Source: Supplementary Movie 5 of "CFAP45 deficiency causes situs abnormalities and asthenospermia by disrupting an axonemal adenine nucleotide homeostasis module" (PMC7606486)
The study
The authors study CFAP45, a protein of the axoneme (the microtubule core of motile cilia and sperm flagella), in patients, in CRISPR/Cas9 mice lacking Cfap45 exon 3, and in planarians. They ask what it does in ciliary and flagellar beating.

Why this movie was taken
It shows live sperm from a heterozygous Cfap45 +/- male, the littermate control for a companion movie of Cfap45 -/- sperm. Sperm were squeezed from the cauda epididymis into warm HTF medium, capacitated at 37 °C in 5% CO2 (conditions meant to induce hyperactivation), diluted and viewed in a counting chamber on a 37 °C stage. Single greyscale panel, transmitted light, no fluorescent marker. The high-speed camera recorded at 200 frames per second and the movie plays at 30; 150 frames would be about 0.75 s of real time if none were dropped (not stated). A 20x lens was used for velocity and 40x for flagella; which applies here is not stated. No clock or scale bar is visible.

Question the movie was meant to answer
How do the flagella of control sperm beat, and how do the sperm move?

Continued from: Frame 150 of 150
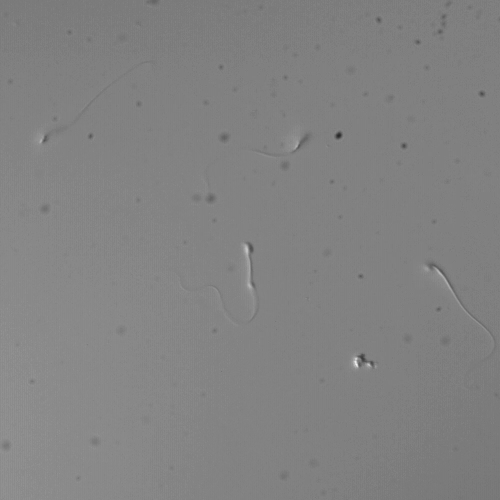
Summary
Dynein arms slide neighbouring microtubule doublets in each sperm's axoneme, and anchoring and cross-links turn that sliding into bends. Bends arise near the head and run tailward, with new ones starting behind them. Times assume 200 frames per second with none dropped.

By frame 9 (about 0.04 s) travelling bends are evident, and all four visible sperm are still beating at frame 150 (0.75 s). The lower central sperm makes deep bends mainly to one side, averaging about 14 Hz over ten beats, with single beats lasting 45–95 ms and reverse bends of varying strength. The left sperm bends deeply both ways at about 10 Hz. The fourth sperm alternates at about 11 Hz as it enters the field. The upper sperm alternates variably and changes focus, probably rolling or tilting.

Earlier notes left swimming unresolved, but comparing frames 1, 60, 98, 118 and 150 shows the paths. The lower sperm turns about once and ends near its starting place. The left sperm loops, the upper follows an arc, and the fourth advances in one overall direction.

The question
The movie answers the question partly. It is clear on flagellar beating: sperm from the Cfap45 +/- male sustain tailward bends at average rates of roughly 10–15 Hz, with reversals (frames 1–9, 60–74 and 98–118). Swimming differs between cells. From frame 1 to 150 the fourth sperm advances about 0.8–0.9 of a flagellum length, while the left and upper sperm follow curved paths and the lower one mainly rotates. Deep, biased bending makes hyperactivation possible in the lower sperm, but in one study hyperactivated mouse sperm beat at about 3.7 Hz, against 8.7 Hz in activating medium (PMC4354980), so its fast beat argues for caution. Four cells, no scale bar and under a second of recording cannot give a population velocity or motile fraction. CFAP45's role needs the Cfap45 -/- movie. There, most of the sperm in view scarcely move, and one of the most active takes about 0.4 s to swap its bend from one side to the other, if the frame rate is the same.

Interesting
1. The lower sperm rotates roughly 34° per beat, opposite in sense to the left sperm's loop. Its head hook stays on the same side of the cell wherever it can be seen, so it probably does not roll, and its dominant bend is concave toward the hook. The left sperm's hook, clear in only a few frames near frame 60, lies on the other side, so the two cells probably show opposite faces and each curls toward its hook. In other work, non-rolling mouse sperm circle in the sense set by which face is up (PMC4354980), and bending toward the hook is one of two hyperactivated patterns linked to different Ca2+ signals (PMC4440731). I am confident of the turning, less so of the left cell's face. Tracking curvature relative to the hook, with Ca2+ imaging, would test this.

2. In the lower sperm, beats with weaker reverse bends near the head are shorter. Between frames 66 and 96 the reverse bend almost disappears and favoured bends follow every 45–55 ms, whereas the beats around frames 60 and 120, with strong reversals, last about 85–95 ms. Full opposite-side sliding may take extra time. The quick beats also turn the cell little: about 40° over four beats (frames 66–109), against about 140° over the two before. Confidence is moderate, because there are only ten beats in one cell and the beat near frame 137 reverses strongly yet lasts only 70 ms. Automated curvature tracing over hundreds of beats could test it.

3. The sperm with the most obvious probable cytoplasmic droplet makes the least net progress, but the droplet is probably not the reason. Most mouse cauda sperm carry one, commonly at the midpiece-principal piece junction, and normal droplets go with motility potential (PMC3796460). Bends also pass it freely here. The cell's one-sided bending without rolling is enough to explain its turning on the spot. Comparing droplet-bearing and droplet-free sperm of both genotypes would help.

